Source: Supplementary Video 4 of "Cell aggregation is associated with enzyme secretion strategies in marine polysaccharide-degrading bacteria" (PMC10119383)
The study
The authors grow marine Vibrionaceae strains on alginate, an algal polysaccharide that the cells break down with alginate lyases. They ask how the level of enzyme secretion relates to the growth and spatial behaviour of single cells, using batch cultures, microfluidics and a model.

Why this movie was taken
It is one of six, showing a pair of strains from each of three species. This one shows Vibrio cyclitrophicus ZF270, picked as the lower alginate lyase producer of its pair, in a representative microfluidic chamber (0.56 µm high, 25 °C) fed 0.1% alginate as sole carbon source. The frames are computer-segmented and tracked cells from phase-contrast images, not fluorescence. Cells traced to the same founder cell share a colour; the meaning of the dark blue objects is not stated. Cells can divide in, stay in or leave the chamber. Images every 8 min; the printed clock runs from 06:56 to 23:52 h. Scale bar 10 µm.

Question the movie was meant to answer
How do cell number and the positions of related cells change over time in the chamber?

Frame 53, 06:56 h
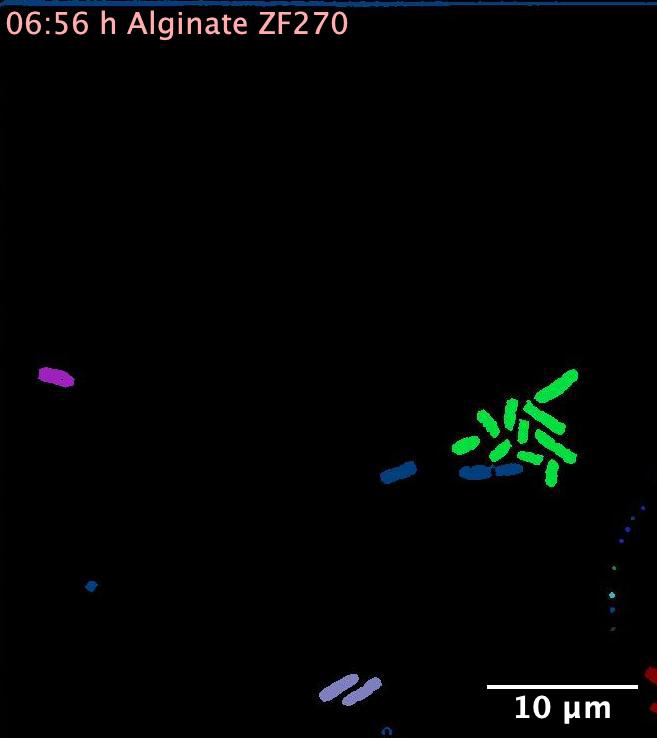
Vibrio cyclitrophicus lives here on alginate alone, a polymer too large to import intact. In alginate-degrading vibrios generally, secreted or surface-bound lyases cut the chain into oligomers, which cells import, cleave to monomers and feed into central metabolism. Freed oligomers diffuse, so a neighbour can use them before they are lost to the surrounding medium. ZF270 makes relatively little lyase, and in other work its single cells grew slowly on alginate until large groups formed (PMC11493405), so staying near kin could raise the local oligomer supply. Against that, crowded cells compete, and Vibrio cells can often swim away. The shallow chamber holds cells in roughly one layer, so the movie can test whether daughters stay beside their relatives or disperse as numbers change.

By nearly 7 h, growth is under way but uneven. The main lineage descends from one cell that was alone at 00:00 and was still only two cells at 03:52; it now has about ten, packed within roughly 8 µm, and their lengths, from about 1.5 to over 3 µm, fit unsynchronised growth and division. Another lineage is a side-by-side pair. One founder is a single cell that is probably a late arrival, because a rod first enters that side of the view at 06:32 and settles by 06:48. Three rods of unstated lineage lie beside or near the large group; in a companion study such cells have no identified progenitor (PMC11493405). Most of the chamber is empty, so space is not yet limiting; the tiny specks are probably not cells.

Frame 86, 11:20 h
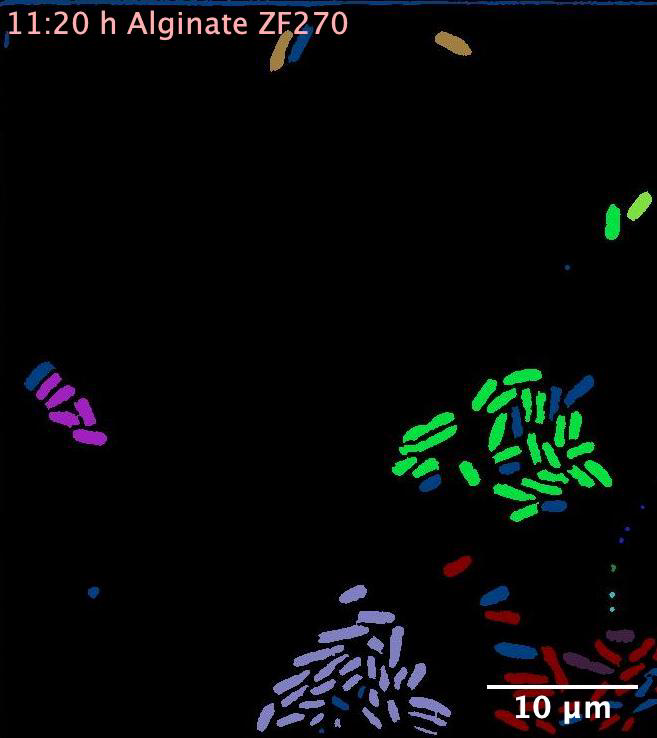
The founder lineages have become separate clonal groups, because most daughters stay within a few micrometres of kin while still growing on alginate. The lineage that began as a pair is four cells by 07:20 and about 27 now, a net doubling every 70 to 90 min depending on where counting starts; rods appearing at its lower side took on its label by 08:08, so the true rate is at the slow end. The largest lineage rises only about 2.5-fold, and barely gains before 07:44, so slower growth, departures or lost tracks must offset its divisions. The single founder divides by 07:44 and its daughters by 08:56, and it has about five or six descendants now, so it was viable.

Retention is incomplete: the largest lineage now has a satellite group beside its main cluster, and a few cells lie ahead of other groups. Gaps and changing orientations suggest loose association plus growth pushing, rather than rigid packing. Shared oligomers could support these groups, but local division alone could also form them. New lineages appear near the edges of the view, probably by immigration. A rod from one of these edge lineages gains the largest lineage's label at 11:20, just as a stationary speck loses it, so that label does not show kinship. Many unassigned rods sit inside clonal clusters, so some are probably kin whose track was lost.

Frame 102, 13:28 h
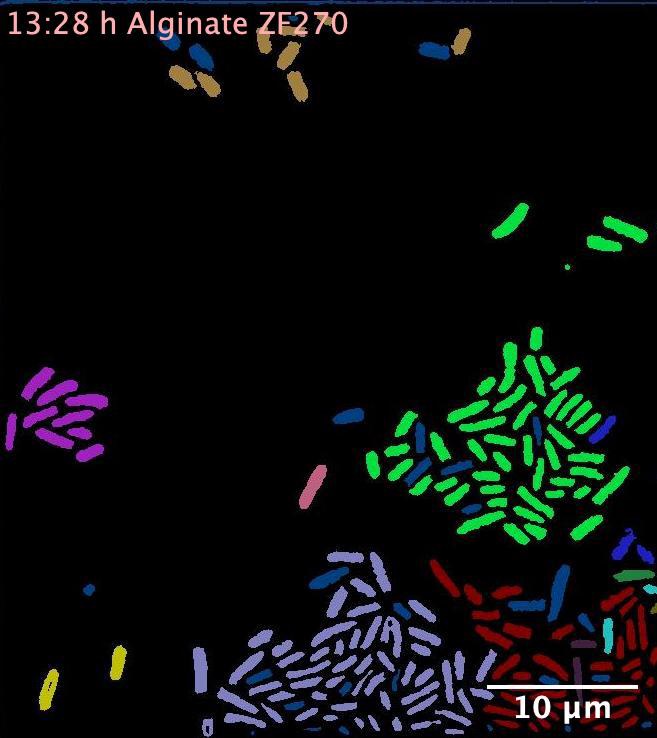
The resident lineages keep growing mainly by local division, so their clonal patches enlarge and begin to meet without mixing. The two largest clusters each roughly double in about two hours, and the lineage from the single founder goes from about five cells to nine. For the lineage that earlier doubled every 70 to 90 min this is slower net growth, from slower division, departures from the view or lost tracks; crowding or oligomer competition is possible but untested. Growth closes the gap between the main cluster and its satellite, while two neighbouring clones now touch along a sharp border. Cells stay loosely spaced, so low lyase output does not stop kin from remaining together.

A lone cell settles between the clusters by 12:24, where two end-to-end unassigned rods lay 8 min before, and lengthens in place from about 2.1 to 3.4 µm by 13:28. That pace would double its length in about 95 min, so a cell several micrometres from any group grows well on alginate, perhaps helped by oligomers from neighbours.

Labels do not always mean kinship. Several rods acquire labels previously carried by stationary specks, including the small group lying above the largest cluster. That group shares the cluster's label but descends from a lineage that entered at the edge of the view, joined at 12:24 by a rod that arrived ready-made.

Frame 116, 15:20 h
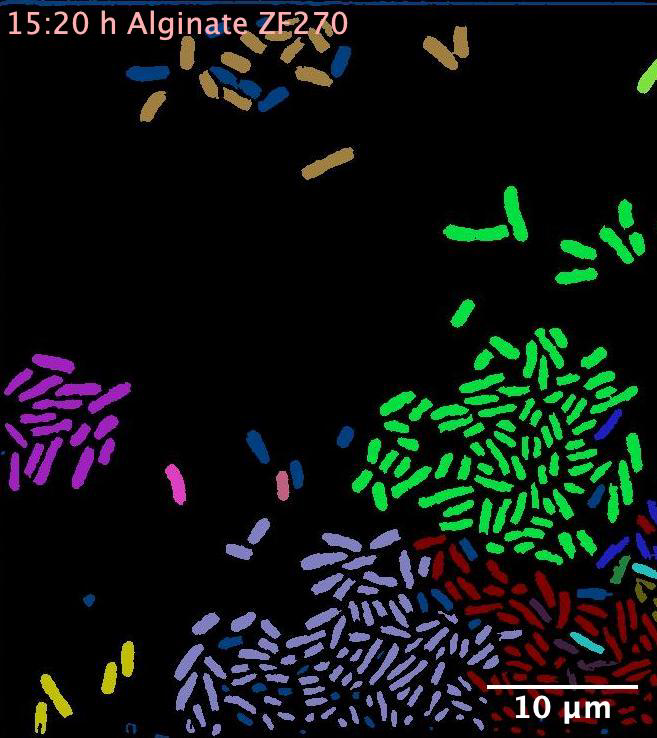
Growth now runs on two scales: large clones keep expanding where they are, while isolated cells also divide but do not always found clones. The largest cluster rises from about 60 cells to nearly 100, and the single-founder lineage from nine to about twenty. Their expansion closes the gap between three neighbouring clones, which meet with little mixing. The outlying group above the largest cluster goes from three to about eight cells, by division plus a rod that appears between it and the cluster by 14:32. It carries the cluster's label only because of the earlier label switch, so it is probably a separate immigrant clone, and its growth says that small groups also do well.

The lone cell seen earlier falls from about 3.3 to 2 µm at 13:36, regrows at nearly the same pace, pinches and splits at about 15:00: two divisions roughly 85 min apart. No sister lies beside it after the first, so that daughter probably moved off; one rod nearby may be the new cell in the open space. After the second, an unassigned rod of equal length stays alongside and is almost certainly the sister.

Cells deep in the clusters look shorter and thinner than edge or isolated cells. Reduced oligomer supply to the interior could slow growth and shrink cells, but segmentation may also trim crowded outlines.

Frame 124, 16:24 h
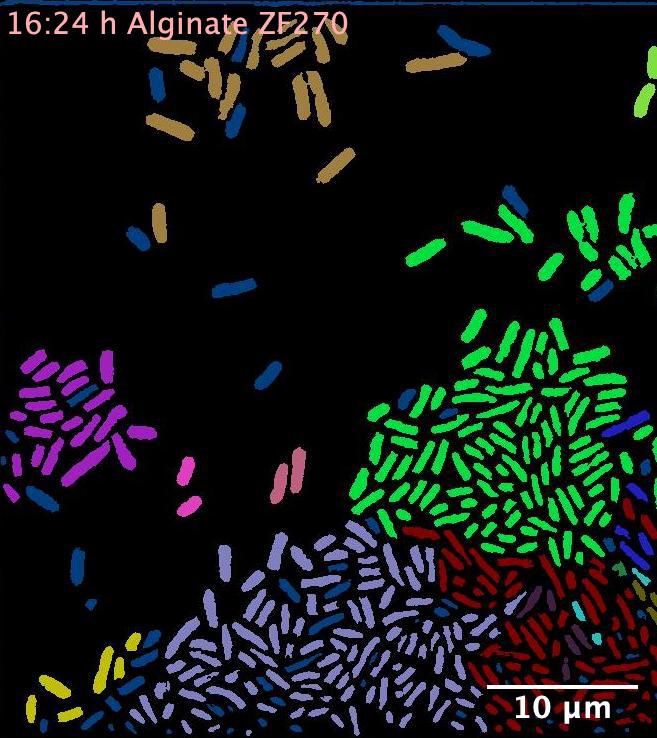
The clones keep growing in place, and small groups outside the crowd grow at least as fast. The outlying group above the largest cluster, which shares the cluster's label but probably not its ancestry, rises from about eight to thirteen or more in 64 min. Early on, a long, pinched rod among them divides and one daughter moves about 3 µm off. The main cluster spreads only modestly, while new cells fill its gaps and the old satellite becomes hard to distinguish. Its interior cells remain thinner than those at the rim, consistent with limited oligomer supply inside, though crowded outlines and local immigration leave this unproven.

The newer lone cell in open space divides at about 16:16 and, this time, both daughters are still adjacent. The nearby apparent doubling at 16:00 is not a new division: the older lone cell and its sister from about 15:00 have stayed side by side, and the sister regains its label.

Some cells do disperse: one from the clone near the chamber's upper edge moves several micrometres away, then settles. Unassigned rods also change position between frames in the open space, probably by swimming.

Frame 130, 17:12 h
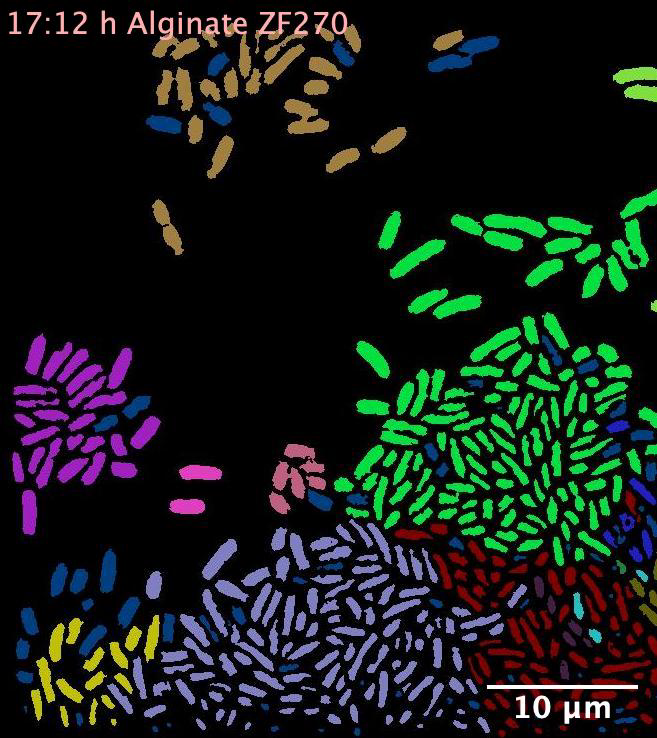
Local division still enlarges the clones, but short-range movement now visibly helps set where cells end up. The strip between the largest cluster and the outlying group is nearly empty at first, then holds one cell by 16:32 and three by 16:40, too fast for division alone. A rod leaves the nearby rim over the same time, so rim cells probably move outward and linger close by, and the outlying group now gains real members of the cluster as well as its own offspring. ZF270 swims less on intact alginate than on its breakdown products, though some cells are motile on both, and nutrients reach such chambers mainly by diffusion, which makes flow a less likely cause (PMC11493405).

Isolated cells also grow: a rod several micrometres below the upper clone lengthens, then splits by 17:12 into two end-to-end daughters. The two daughters of the lone cell remain together and elongate without dividing, so solitary growth on alginate is not ruled out by low lyase output, though oligomers may diffuse in from neighbours.

The nearby pair of sisters gives three cells by 16:40 and four by 17:04, both clear divisions. At 17:12 seven ragged outlines appear there, too many for 8 min, so some are probably fragments of one cell or relabelled neighbours. Unassigned rods gather near the lower corner clone, consistent with immigration or local dispersal.

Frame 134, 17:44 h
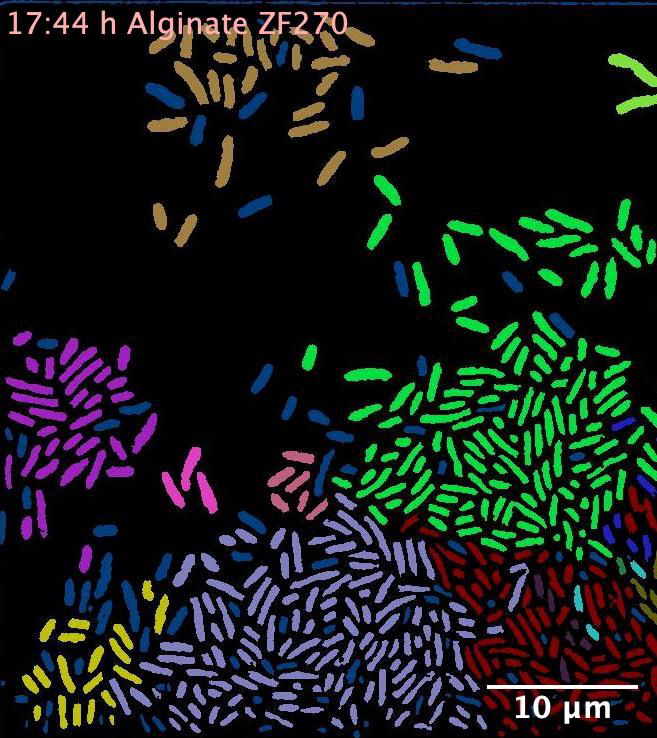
The clones keep expanding, but cells from their margins now occupy the open space between lineages. In the outlying group above the largest cluster, two long rods each split by 17:20; their daughters then spread over several micrometres, and two come to lie close to the upper clone. Division followed by short moves therefore spaces sisters out without fully scattering them. The separated end-to-end sisters below the upper clone likewise stay about 2 µm apart.

From 17:28, several unassigned rods appear beside the largest cluster's open flank, probably shed kin, though immigrants are possible.

The lone cell's two daughters become a labelled trio by 17:44, but all three rods are long, too long for a fresh division; the third is probably the unassigned neighbour seen close by a frame earlier.

Outlines thin across the chamber, and isolated cells narrow more than packed ones, although nothing has changed around them. Absolute width is therefore weak evidence for starvation, even though interior cells remain the narrower ones.

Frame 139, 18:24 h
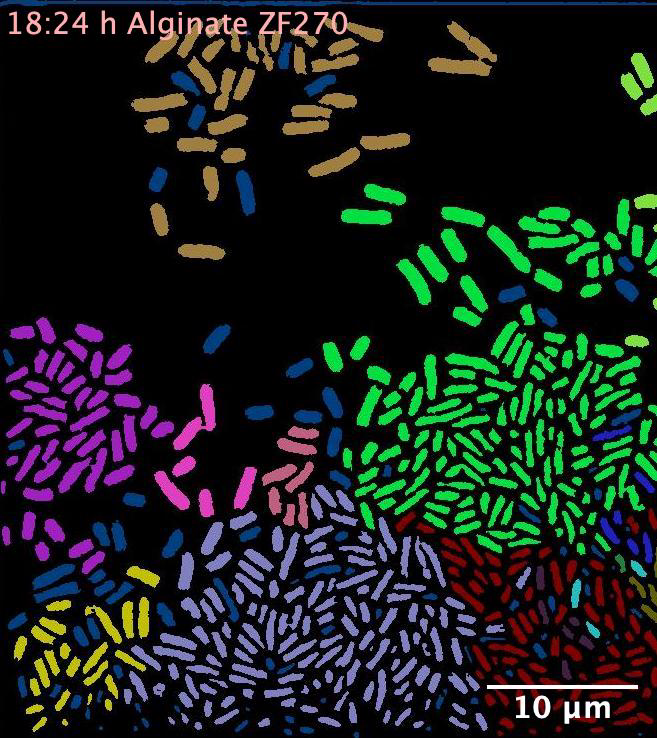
The patches keep growing by division, while cells at their margins trickle into the gaps. Below the left-edge clone, two rods are each replaced by a pair of short, parallel cells by 18:00, probably sisters that turned alongside each other after division; they then spread slightly, and the clone's rim nears the former trio. That group reaches six labels: one long rod is replaced by two short ones by 18:24, a convincing division, but relabelled neighbours probably account for part of the rise.

Isolated cells grow too. Of the sisters below the upper clone, one lengthens from about 2 to 3 µm while their spacing widens from about 2 to 3.5 µm.

Unassigned rods off the largest cluster's flank change position almost every frame without building up, which suggests motile cells passing through, whose tracks are lost because they move too far between frames. Clone borders in the crowd stay sharp, so exchange is mostly at open margins. Outlines of loosely spaced cells have thickened again while packed cells hardly change, so the contrast in width between rim and interior itself swings within minutes and is a poor measure of starvation.

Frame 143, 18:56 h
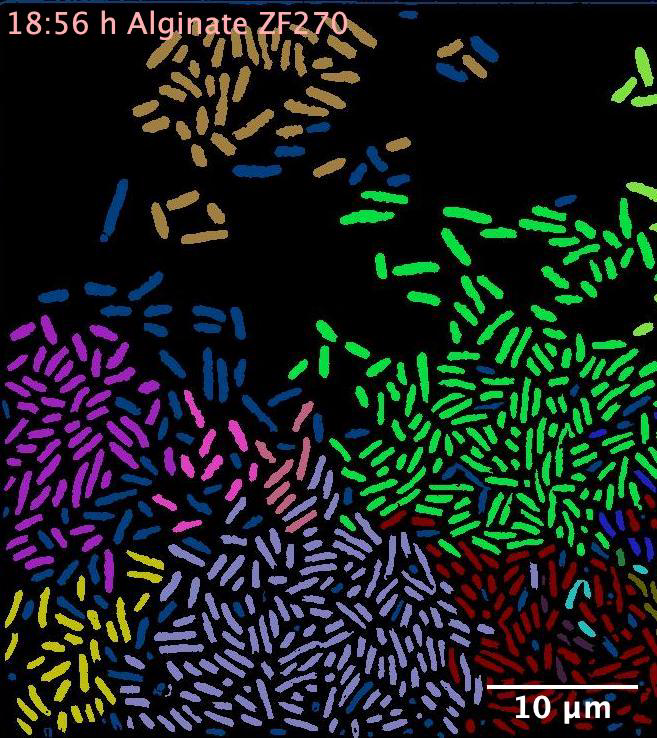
The space between the left-edge clone and the largest cluster now fills mainly by arrival. Unassigned rods there rise from about six to sixteen between 18:48 and 18:56, and all cells there from about 19 to 28, too fast for division at any rate seen so far, and they stay afterwards. They could be swimming immigrants or cells shed from nearby rims. In the same 8 min the packed cells of the lower clones shift by about 0.5 µm, several times their usual step, while the upper clone and the far side of the largest lineage stay almost still. A local push or brief disturbance may therefore have helped displace cells into the gap and break some tracks. Several arrivals lie as parallel pairs, so some divisions probably contribute. Remaining near growing clones could give them access to shared oligomers.

Growth continues too. The former trio's group goes from six labelled cells to about ten, and one of its long rods pinches by 18:48 and probably splits. Beside the upper clone, two related rods, long and in one case already pinched, are replaced by four short ones at 18:32, which stay together. Two carry no lineage label, so some unassigned cells are almost certainly kin whose track broke at division.

The outlying group now joins the largest cluster through a loose bridge of cells, while packed clone borders remain sharp.

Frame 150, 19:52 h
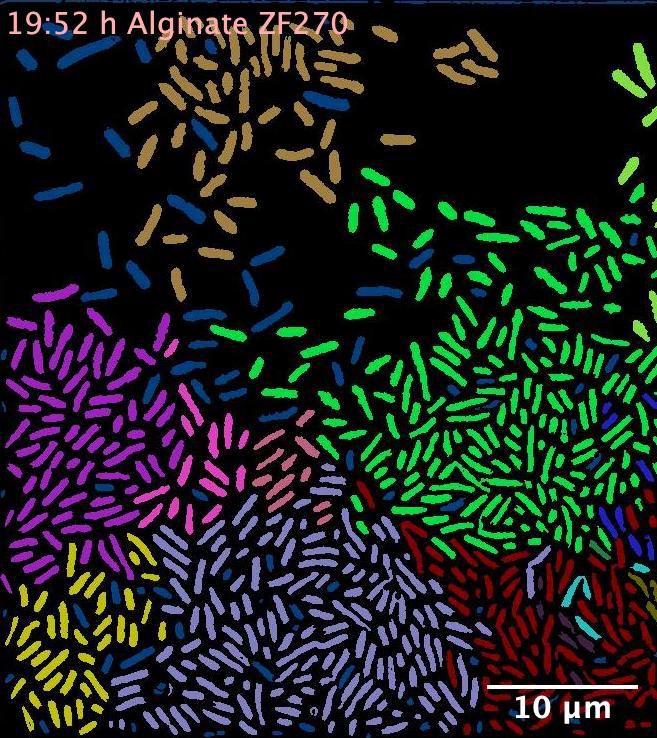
The clones are closing the remaining open space from both sides, by growth plus short-range movement. The upper clone merges with its small satellite of kin as both add cells; one long rod there is replaced by two short end-to-end daughters at 19:36. Opposite it, cells of the largest lineage shift about 4 µm beyond their rim, then settle above the two small groups. Unassigned rods in that space number about eleven to eighteen, so the earlier burst of arrivals did not continue, though others appear and reposition near the upper left edge, suggesting swimming.

The four sisters or cousins beside the upper clone stay together and have lengthened from about 2.1 µm at 18:32 to 2.7 µm without dividing. That pace would double their length in about 3.5 h, against roughly 95 min for the lone cell before 15:00, so single cells outside the crowd now grow less than half as fast; oligomer limitation is possible but untested. Two regain their lineage label, supporting broken tracks.

The former trio's group rises to about fifteen, but unassigned rods between it and the left-edge clone dwindle, so relabelling probably inflates both counts.

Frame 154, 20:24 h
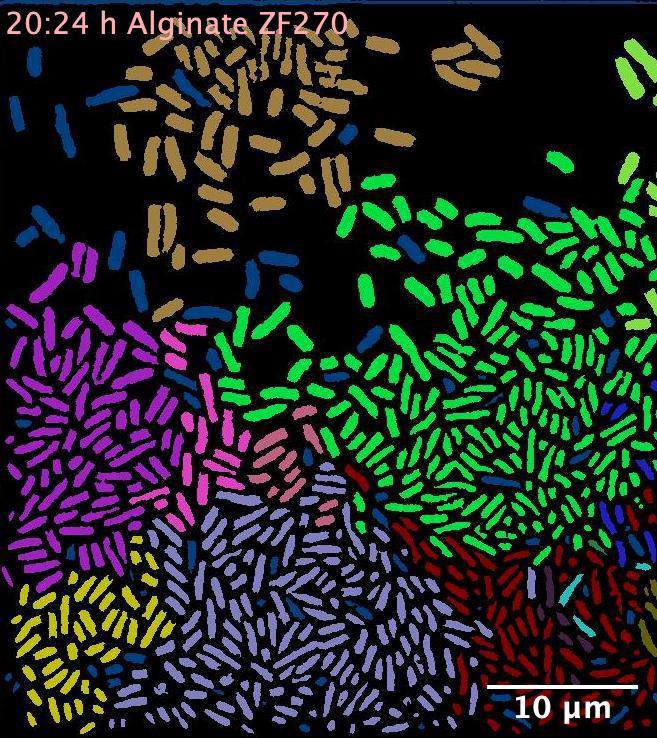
The clones narrow the gap between them but do not close it, and their margins keep rearranging while dense interiors hold position; an open pocket several micrometres wide remains between the upper clone and the largest lineage. Cells of the largest lineage above the two small groups turn and shift by a few micrometres between 19:52 and 20:00, then mostly settle, probably through brief swimming or pushing. A rod of the upper clone's satellite moves about 1.5 µm by 20:16 and meets the former trio's group, so separate lineages now touch loosely at one side of this pocket.

Division still adds cells. Above the left-edge clone, a long rod is replaced by two short parallel daughters at 20:24; a long unassigned rod splits end to end at 20:08, and its daughters soon separate.

The four relatives beside the upper clone reach about 3.1 µm without dividing, extending their minimum cycle to about 110 min. Slower growth well outside the crowd argues against crowding as its only cause; oligomer scarcity remains possible. Unassigned rods near the upper left reposition almost every frame without settling into a group, consistent with motile cells.

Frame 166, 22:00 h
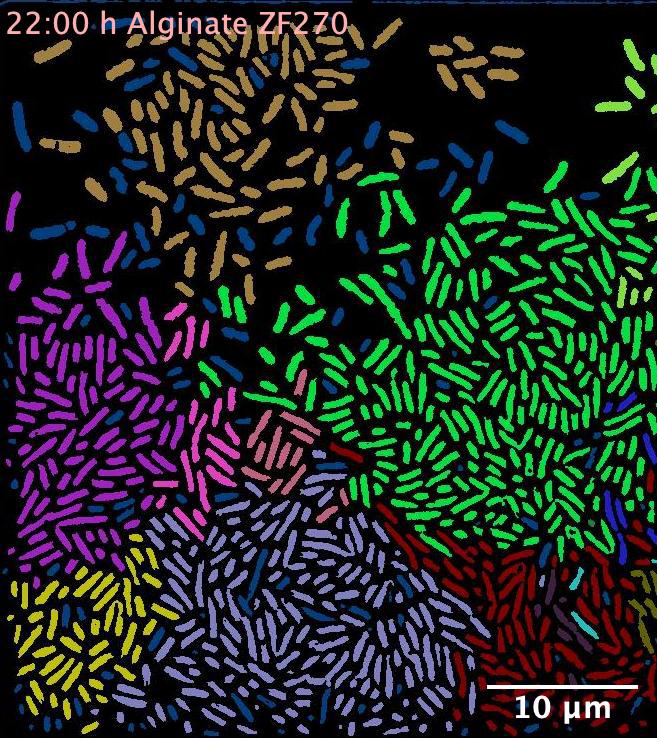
Growth continues, but more slowly than early on, and open margins fill by dispersal as well as division. The chamber's outlined cells now take nearly 7 h to double, against about 2 h before 11:20. The four relatives beside the upper clone divide one by one between 20:40 and 21:28, leaving seven shorter cells that stay together; an eighth, its label lost, appears at one division and then leaves. Dating from 18:32, their cycles lasted about 2.1 to 2.9 h, so they grow slowly rather than having stopped; scarce oligomers could explain this, though other limits are possible.

In the upper clone's lower extension, a rod about 3 µm long is replaced by two short end-to-end daughters by 21:44, while the largest lineage's loose upper rim packs more tightly. There one rod lengthens from about 4.6 to 5.5 µm without dividing. The pocket between these clones stays open until about 21:28, then gains many scattered unassigned rods within 16 min, too fast for division there. They are probably swimming cells shed from nearby rims or immigrants, though lost tracks may contribute. The lower clones' shared borders barely move, so any interior growth there fills gaps or is offset by losses.

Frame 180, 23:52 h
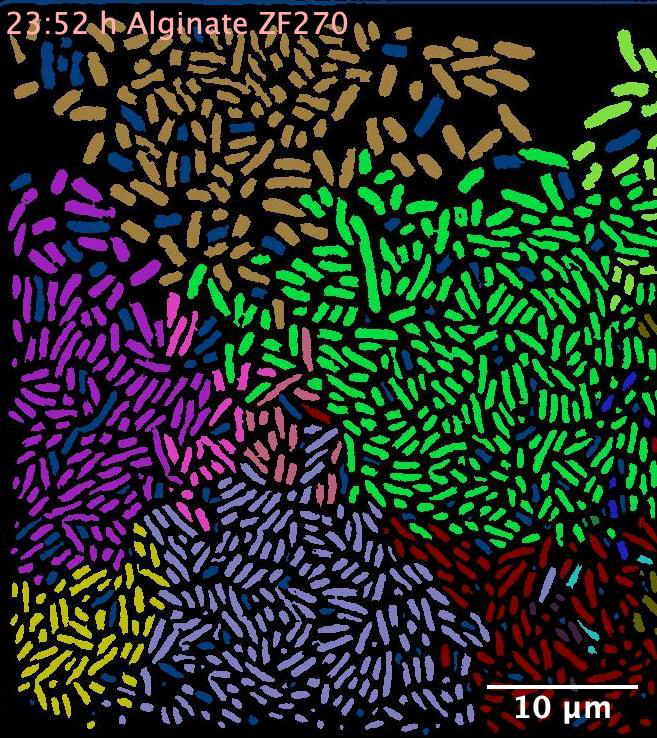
The clones now close the pocket by packing in from both rims. Cells of the upper clone and the largest lineage meet there by 23:36 along a fairly sharp, unmixed front, while unassigned rods in the pocket become fewer, so relabelling probably accounts for part of the gain. The lower clones' borders again barely move; nearly all gain in territory is by the clones that still have open rims. Total outlines rise only from about 850 to 930 in nearly two hours.

Growth is slow at the margin. The seven relatives beside the upper clone lengthen but remain seven after nearly two hours, consistent with their earlier cycle of 2 to 3 h. Additional kin settle between them and the parent clone, joining the two, mainly by short-range movement or regained labels. At the largest lineage's rim, the long rod turns upright at about 22:10 and lengthens from 5.5 to about 6.8 µm without separating. It has been one steadily growing outline since about 19:20, when it measured 3.7 µm, so this is probably a single cell whose growth outruns division rather than two cells merged.

By the end, low lyase output has not prevented large, kin-dominated patches. Shared oligomers could favour staying together, but this movie alone cannot separate that from local division in a shallow chamber.

